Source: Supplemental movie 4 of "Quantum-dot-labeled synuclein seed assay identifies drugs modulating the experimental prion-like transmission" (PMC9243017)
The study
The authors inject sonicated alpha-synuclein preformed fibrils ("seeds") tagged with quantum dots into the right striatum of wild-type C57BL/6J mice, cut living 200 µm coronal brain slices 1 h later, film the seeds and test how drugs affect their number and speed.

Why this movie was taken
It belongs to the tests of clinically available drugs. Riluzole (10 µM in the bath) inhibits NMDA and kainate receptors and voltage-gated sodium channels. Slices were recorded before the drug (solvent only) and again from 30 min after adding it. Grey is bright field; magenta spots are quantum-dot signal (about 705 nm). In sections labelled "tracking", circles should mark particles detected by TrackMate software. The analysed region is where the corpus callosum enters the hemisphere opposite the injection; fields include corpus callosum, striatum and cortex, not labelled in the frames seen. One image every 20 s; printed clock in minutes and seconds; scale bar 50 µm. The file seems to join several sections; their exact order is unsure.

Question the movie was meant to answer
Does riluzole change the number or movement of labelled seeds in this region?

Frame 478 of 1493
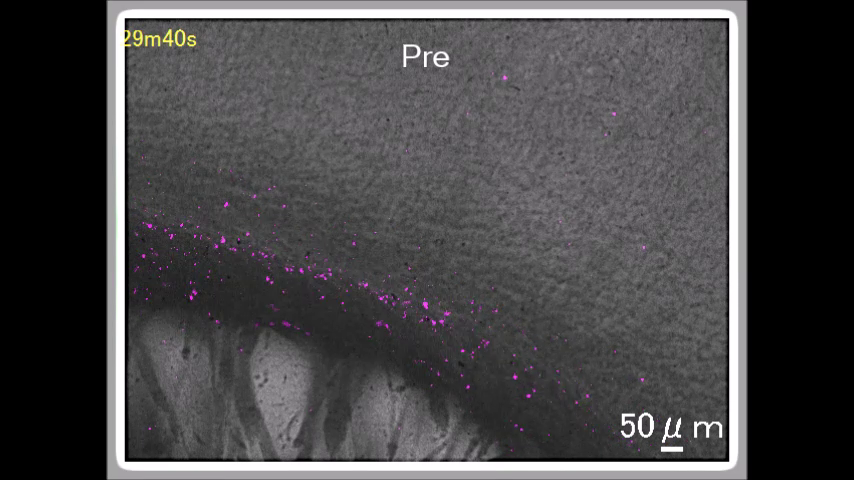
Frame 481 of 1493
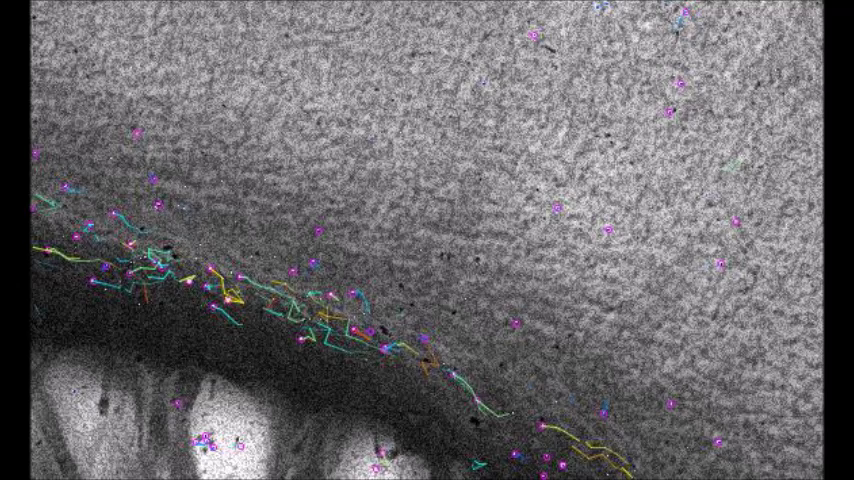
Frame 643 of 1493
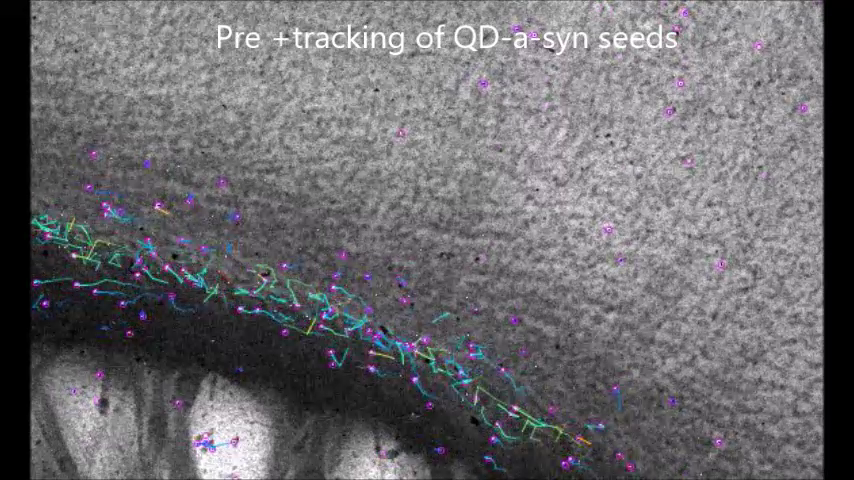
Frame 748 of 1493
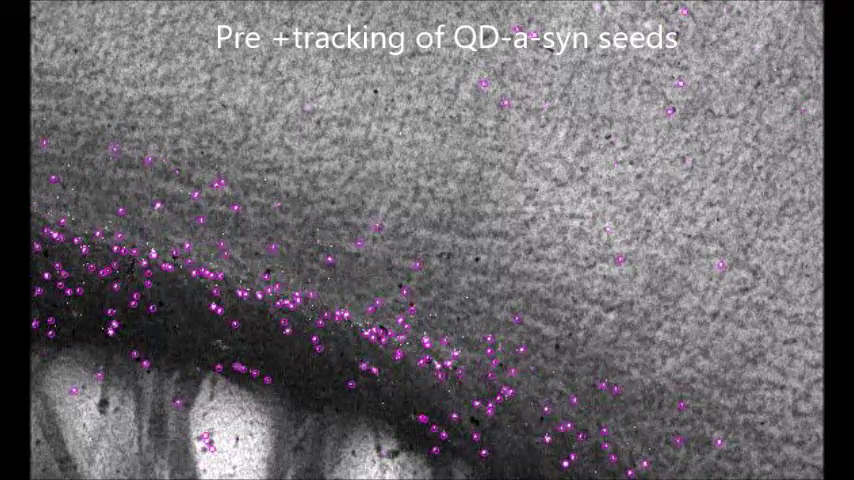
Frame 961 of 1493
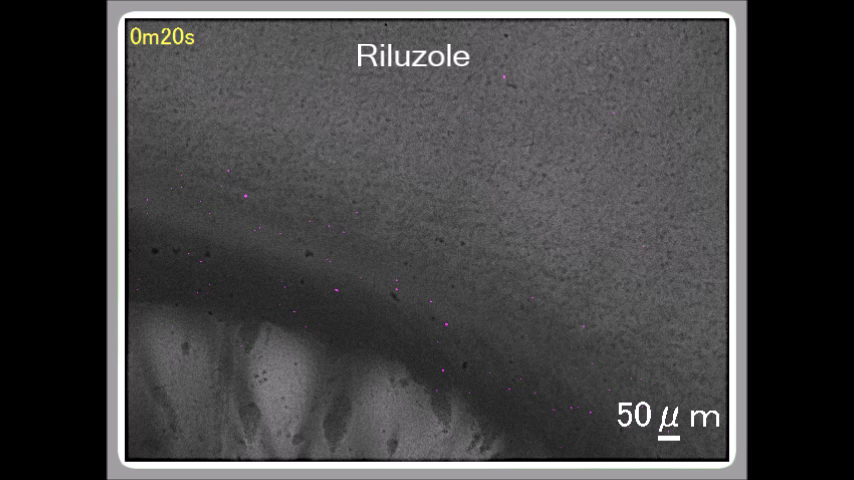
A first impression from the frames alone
Slow deep callosal seeds vanish between recordings although their own speed could not carry them away. Seen: late in baseline the deep callosum holds many puncta, including a patch that keeps its place from about 20 min and enlarges. Most deep seeds net less than 0.1 µm/s (note 5). At the start of the riluzole recording few remain and there is no comparable patch. Inference: at that speed a seed covers only about 180 µm in 30 min, well short of the field's length, so simple lateral export while supply falls does not explain the loss unless the gap was much longer. Quieting entry into axons (the favoured reading) empties the fast stream but not a slow pool. The remaining options are a focal-plane change, release or speeding up of held seeds, quantum-dot loss or cellular clearance. This is the strongest clue that the count drop contains something beyond reduced entry.

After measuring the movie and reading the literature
Deep-seed loss coincides with a refocused slice
Deep callosal seeds drop four- to fivefold between the baseline and riluzole recordings, but the focus and tissue position changed across the same unfilmed gap and stationary spots outside the tract also faded, so the loss is more likely optical than a new effect of the drug, although no test here settles it.

Deep callosal seeds accumulate in baseline and are nearly gone when the riluzole recording begins: about 30-43 detected spots per frame become 5-6. The growing border patch is real. This is one slice and one recording pair.

The loss is not special to the deep pool: the stream falls about eightfold, the deep band four- to fivefold. 'Most seeds are slow' depends on tracking: 30% of 53 deep tracks are below 0.1 um/s at one linking limit and just over half at a stricter one. For the static minority the reader's arithmetic stands; resampled speeds leave most deep seeds in the field after 30 or 60 min (87%, 65%).

What cannot be tested comes first. There is no z-stack, filmed gap or vehicle-only pair. A substitute test, whether spots survive better where the bright field matches better, failed in all three movies.

My reading, at about 60%, is still that a changed optical section dominates the deep loss. Callosal texture disappears, other debris becomes sharp and the striatal border shifts 7-14 um. Outside the callosum stationary spots persist in baseline (11/11, 8/8) and under drug (3/3) but only 3/11 cross the gap. Under riluzole, 4 of 5 static deep spots remain for 25 min and the deep count is flat, so no drug-driven loss is seen while filming. Dynasore and dynein-inhibitor movies show a similar jump (9/37 and 11/32 cross).

Several measurements oppose this. Bright spots cross less often in the tract (2/16) than outside (4/8); the three brightest far-cortical spots survive while the brightest deep spot goes from 148 to 0; six of seven deep spots at well-matched places vanish. Uniform dimming by 0.25-0.36 could lower the deep count to 7-14 but not erase that brightest spot. Cortical TrackMate markers did not fall. Bicuculline and ampakine raise counts in the same protocol, and riluzole counts recover on washout, so handling cannot explain the paper's group results.

The chief rival, about 30%, is ordinary: the deep clumps were young, only one could be tested for persistence in baseline, and they may have been paused seeds that moved on while entry fell. Drug-triggered release is unlikely (about 6%), and activity block lowers aSyn aggregate release in culture (PMC9395532).

The paper plots only whole-region counts and explains them by entry (Fig. 5a). The deep loss is seen; its cause is inferred. It is not good evidence for an added biological process.

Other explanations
A. Ordinary transport: paused deep seeds resume and leave while entry falls (about 30%). For: 70% of deep tracks exceed 0.1 um/s at 6 px linking; the static clumps were young and only 1 could be tested for persistence in baseline, so they may be pauses (8/34 late tract spots existed 15 min earlier); bright tract spots are lost more than outside ones. Against: resampled speeds leave 87% of deep seeds after 30 min, 65% after 60; this simulation treats each net speed as permanent and allows no exit in depth. Gap length is not given exactly: Methods say imaging 30 min after drug; Fig. 3a puts pre at 2 h and drug at 3 h.
B. Riluzole releases or remobilises held seeds (about 6%). For: tract-biased loss. Against: deep static spots persist under drug (4/5); stationary spots outside dim too; similar jumps with dynasore and dynein inhibitor; in culture, silencing activity lowers aSyn aggregate release (PMC9395532). An early transient in the gap is not excluded.
C. Clearance or quantum-dot loss (about 4%). Against: no decline while filmed; authors state no photobleaching.
D. Display scaling exaggerates the drop: TrackMate-marked objects about 170 to 64 (38%, estimate), milder than the displayed fall. Not enough alone: dimming is unequal and bright deep spots reach zero.

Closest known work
PMC9243017 (opened) is nearest: same movie, whole-region drop; not reported there are the deep pool's loss and the changed bright field across the gap, neither of which is new biology. PMC4789229 (opened, passages): 81% of anterogradely transported aSyn fibrils in medium after 24 h in cultured neurons; no riluzole, much longer times. PMC9395532 (opened, passages): aSyn aggregate release follows activity and falls with TTX or CNQX/APV, opposite in sign to riluzole-driven release. PMC6924077, PMC12009960: openings only. Searches found no report of a vanishing static callosal pool.

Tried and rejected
Local bright-field match as predictor of spot survival: no relation in 3 movies (p=0.19, 0.51, 0.74; pooled 2/19, 9/50, 13/56 from worst to best match). Reverse turnover in the tract: uninformative. Global phase correlation dominated by captions; replaced by local matching. Automatic ridge fit bent onto a static spot; its region counts are not used. First ring detector failed; mask-based counts merge crowded markers. Spot width did not show the border patch out of focus (8.5 vs 8.1 um).

